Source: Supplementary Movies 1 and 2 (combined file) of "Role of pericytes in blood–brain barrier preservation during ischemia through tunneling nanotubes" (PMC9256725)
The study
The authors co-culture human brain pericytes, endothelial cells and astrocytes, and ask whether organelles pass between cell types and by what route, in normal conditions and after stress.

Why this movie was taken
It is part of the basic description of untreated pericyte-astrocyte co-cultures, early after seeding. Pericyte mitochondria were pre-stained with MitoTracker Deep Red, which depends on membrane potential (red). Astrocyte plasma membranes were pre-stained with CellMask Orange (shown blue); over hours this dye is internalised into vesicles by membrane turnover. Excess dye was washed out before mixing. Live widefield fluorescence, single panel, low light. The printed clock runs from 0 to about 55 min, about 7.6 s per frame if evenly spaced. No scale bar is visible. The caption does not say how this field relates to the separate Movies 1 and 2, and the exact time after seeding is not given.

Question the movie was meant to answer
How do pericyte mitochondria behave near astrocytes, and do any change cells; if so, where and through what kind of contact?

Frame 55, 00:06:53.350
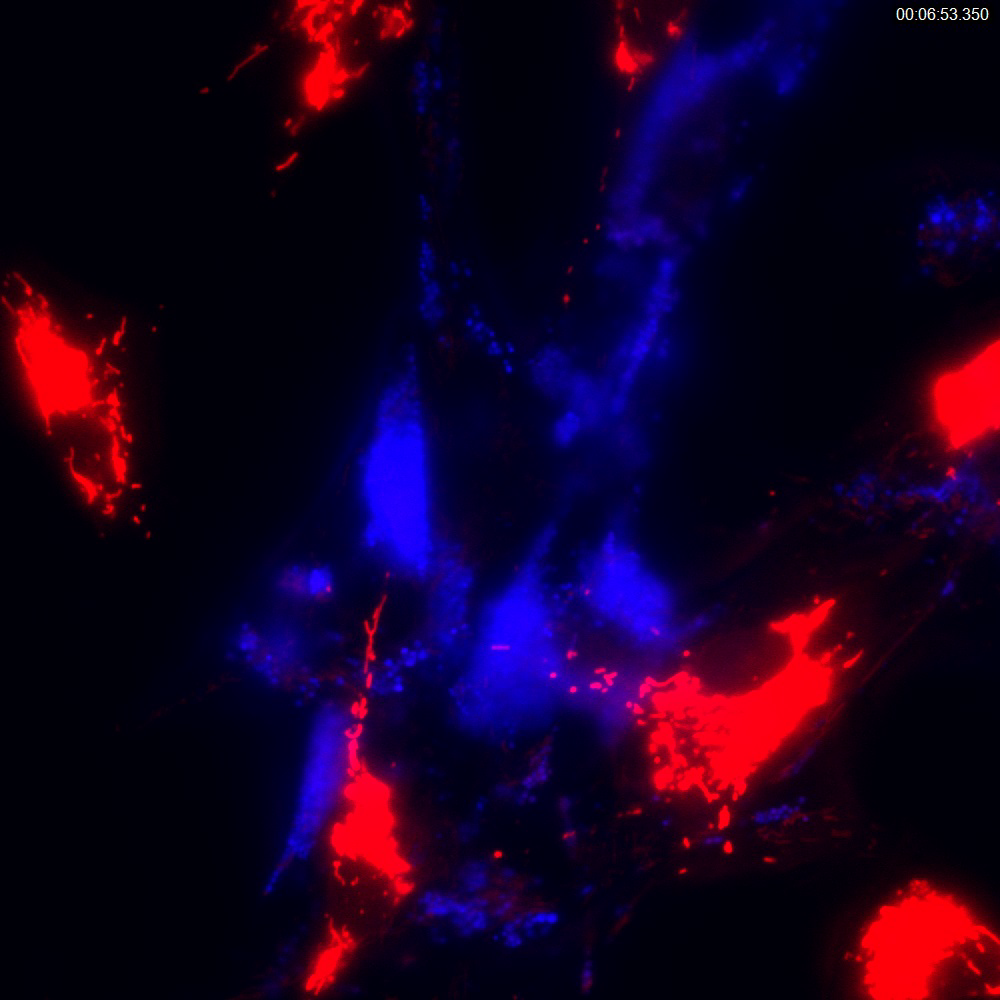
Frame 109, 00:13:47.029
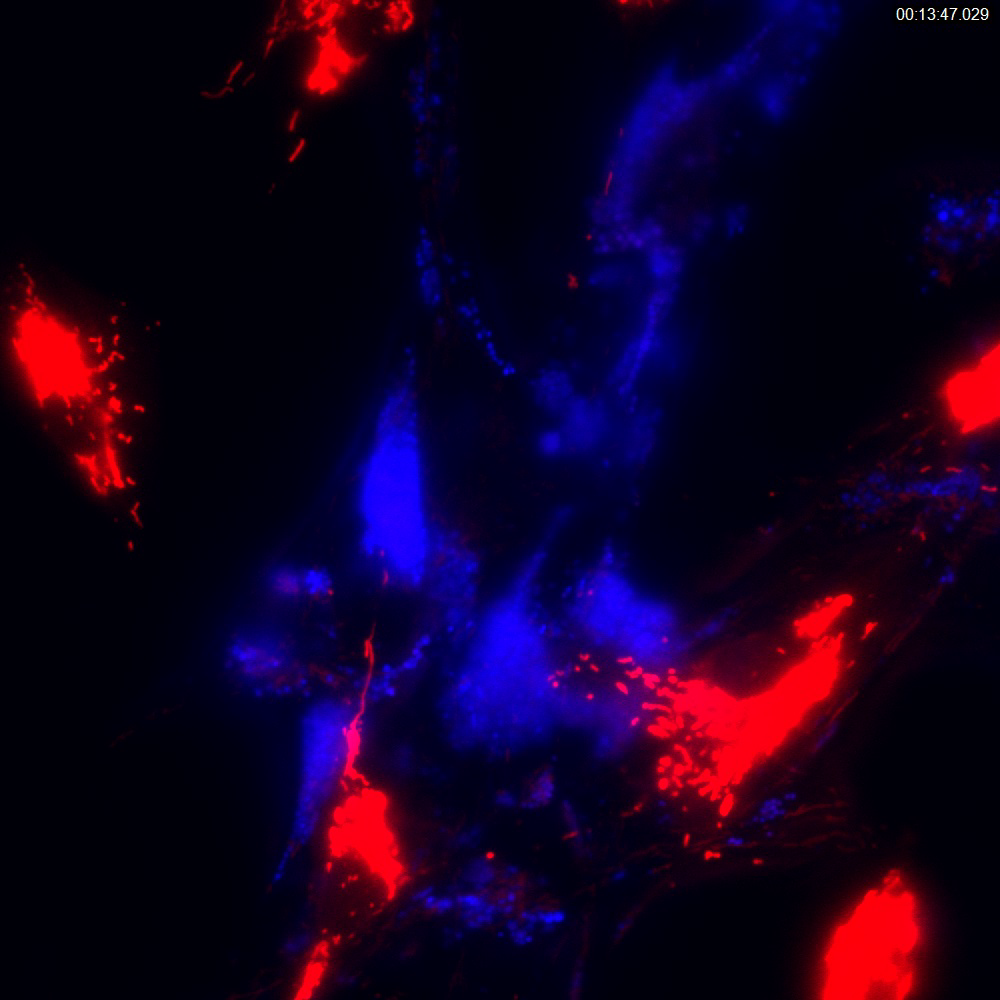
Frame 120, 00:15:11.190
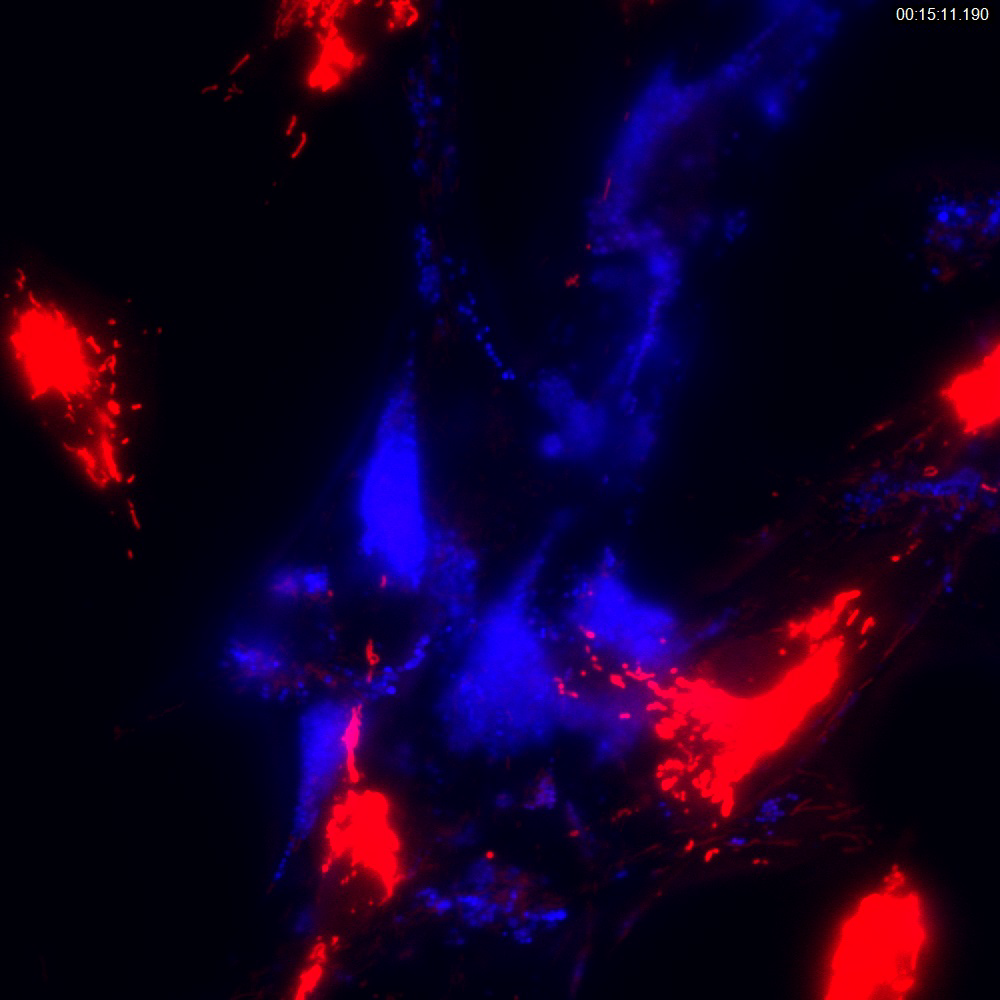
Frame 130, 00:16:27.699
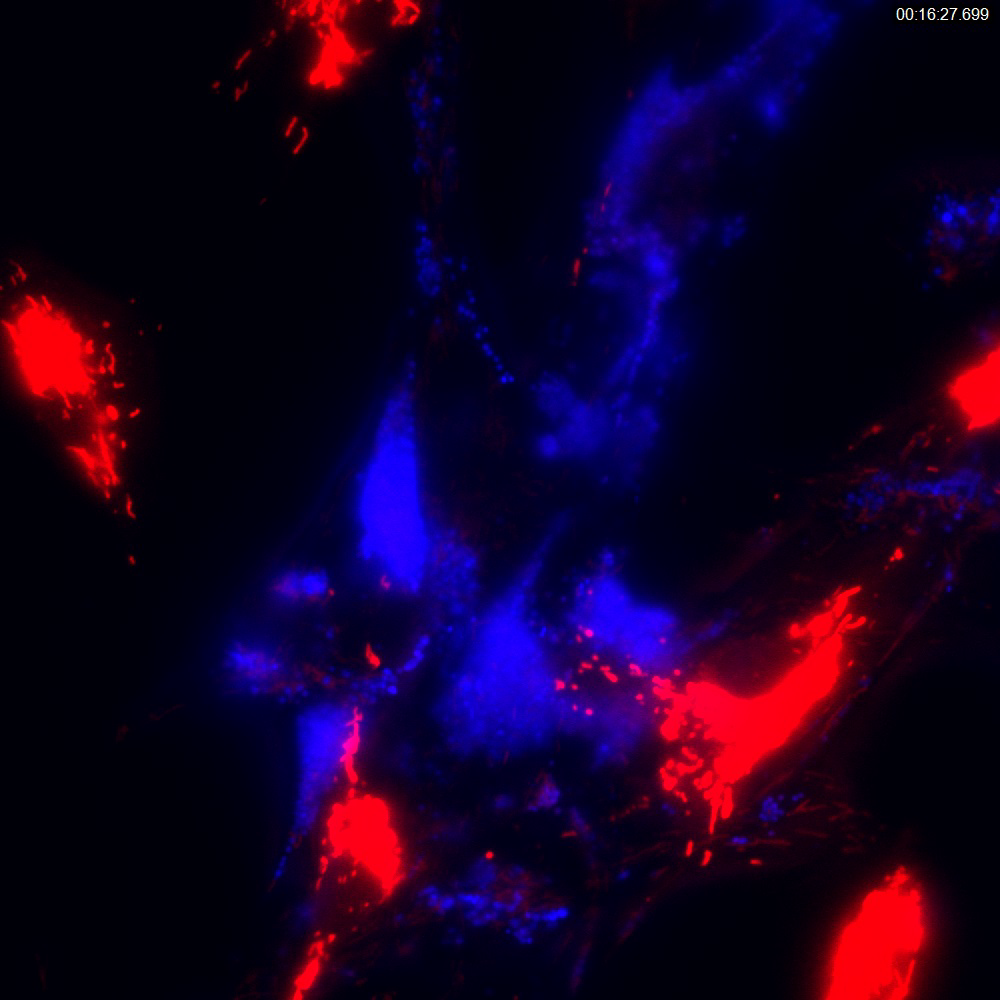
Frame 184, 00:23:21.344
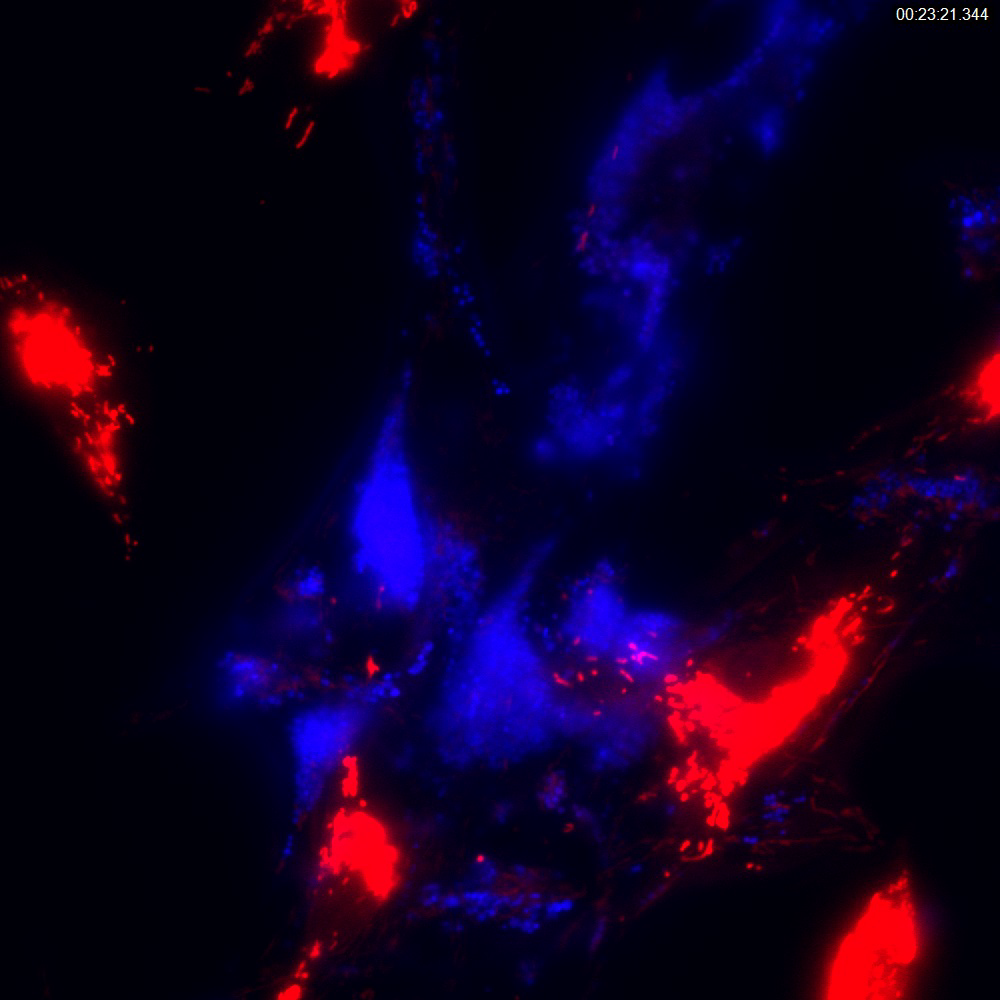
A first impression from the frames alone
A departing pericyte leaves a line that carries mitochondria both ways and becomes fuller after the body has gone. Seen: two mitochondria move outward from the retreating base around 5 to 7 minutes. Others later travel back toward that side, new ones join from about 26 minutes, and the population on the line grows long after the body leaves view. Known: retraction processes can contain cytoskeleton, and migrating cells can discard damaged mitochondria in migrasomes (mitocytosis). Inference: two-way traffic and late arrivals suggest a working process still connected to the cell, unlike simple disposal. This could be a persistent contact that supplies an astrocyte from a distance.

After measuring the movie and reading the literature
Pericyte's trailing line empties, then refills with mitochondria
In one of one such line filmed, the string of mitochondria that a pericyte left along an astrocyte first shortened and thinned, then from about 26 minutes was restocked from the side where the pericyte had gone; a still-attached cell arm that retracts and grows out again is the likely but untested cause, and delivery to the astrocyte is not shown.

What is missing comes first: the late mitochondria enter from outside the frame, the pericyte membrane is unlabelled, and nothing was cut. So the cause is untested. What follows is one line from one pericyte.

At the start, a pericyte at the top overlaps the upper part of an astrocyte. As its body withdraws, leaving view at about 15 min, a string of pericyte mitochondria remains along the astrocyte's border. The reader's description is right.

The line is active. Two mitochondria leave the retreating base at about 5-7 min and run outward. Then the balance turns inward: one runs back toward the pericyte side, and the far end of the line shortens from y about 300 to 215 px. By 23-25 min only 8-9 spots remain. At 25.7 min bright spots appear at the top edge and travel down frame by frame, with more arrivals near frames 298, 325 and 340. Counts reach 35 at frame 361 and fall to 23 by frame 421. Directed runs are 3 outward and 15 inward before frame 200, then 45 and 22.

Several measurements temper this. The tracker hid the area beside the saturated body early on; the strictest setting gives p = 0.053; the near half alone shows no switch, with a single early run. Focus or gain steps at frames 318 and 359 inflate later counts, leaving about 1.5-fold growth before them. A distant region also loses sharpness near frame 205, though spots that travel in from the edge are not a focus effect. The astrocyte drifts almost only downward, so it does not explain the reversal.

The simplest account, by inference, is a pericyte arm still joined to its cell that retracts and grows out again, mitochondria moving in and out by ordinary transport. Its near part widens into a triangle after about frame 320, unlike a nanotube. Simple disposal fits badly. A neighbouring pericyte is not excluded. Two other withdrawing arms, one in this field and one in Movie 3, do not refill; 0 of 5 movies repeats it.

The claim that this supplies an astrocyte from a distance is not supported: widefield overlap cannot show entry.

The paper uses this field for two other cells, Fig. 1A1 and A2; I found no mention of this line in the parts read. Links drawn out as cells separate and carrying mitochondria both ways are known in B-lymphoma cells, and pericyte nanotubes carry mitochondria to endothelium. What is left as new is a single clear sequence of loss and refill. A wider field with a pericyte membrane label would decide it.

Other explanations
1. A different pericyte beyond the top edge supplies the late mitochondria, or the first comes partly back: about 17%. For: source out of view. Against: same path as the old line, no haze at the edge. Not excluded.
2. A tunnelling nanotube or persistent contact feeding the astrocyte: about 7%. For: the paper describes such bridges. Against: the near part is wide and branched; widefield overlap cannot place mitochondria inside the astrocyte; F-actin and detachment from glass are untested for this line.
3. Migrasome/mitocytosis disposal as the main account: under 3%. Predicts stranded or one-way cargo; here cargo returns and is replaced. The lower pericyte strands a fragment that persists without refilling.
4. Focus, gain or drift as the whole account: about 3%. Inflates counts at frames 318 and 359, and a regional sharpness change coincides with frame 205, but spots translating from the top edge are not a focus effect.
5. Dye leaking into astrocyte mitochondria: unlikely; bright spots arrive along the line.

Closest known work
Nearest opened: PMC11011538: B-lymphoma nanotubes elongate as touching cells move apart and carry mitochondria one way or both ways, saltatory, mean 28 nm/s, with kinesin and myosin VI. Same: two-way traffic in a link drawn out by separation. Differs: homotypic lymphocytes. Left as new: only the sequence in one pericyte line, mostly inward with loss, then mostly outward with refill.
PMC9256725 (source, opened): mitochondria moving along pericyte-astrocyte bridges; same cells and field. Differs: emptying and refilling not described in the parts read.
PMC11394577 (opened): pericyte TNTs carry mitochondria to endothelial cells; no return traffic in the passages read.
PMC9786993 (opened): review of migrasomes and mitocytosis; disposal, not restocking.
Abstract only: PMC10195781, two-way transfer between neuronal and microglial cells; PMC13578765, between glioblastoma cells and astrocytes. Searches for reused or re-extended retraction fibres gave nothing close, but cover only open titles and abstracts.

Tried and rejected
Whole effect as focus or display change: rejected for arrivals from frame 203, accepted as inflating counts at frames 318 and 359. Drift or drag by the astrocyte: rejected. Pixel scale by matching Movie 1 to this movie: failed (best score 0.67, ambiguous), so distances stay in pixels and speeds cannot be compared with published ones. First drift script failed on a library argument and was rerun. Direction switch in the proximal half: not shown, one early run only. Repeat elsewhere: none found.

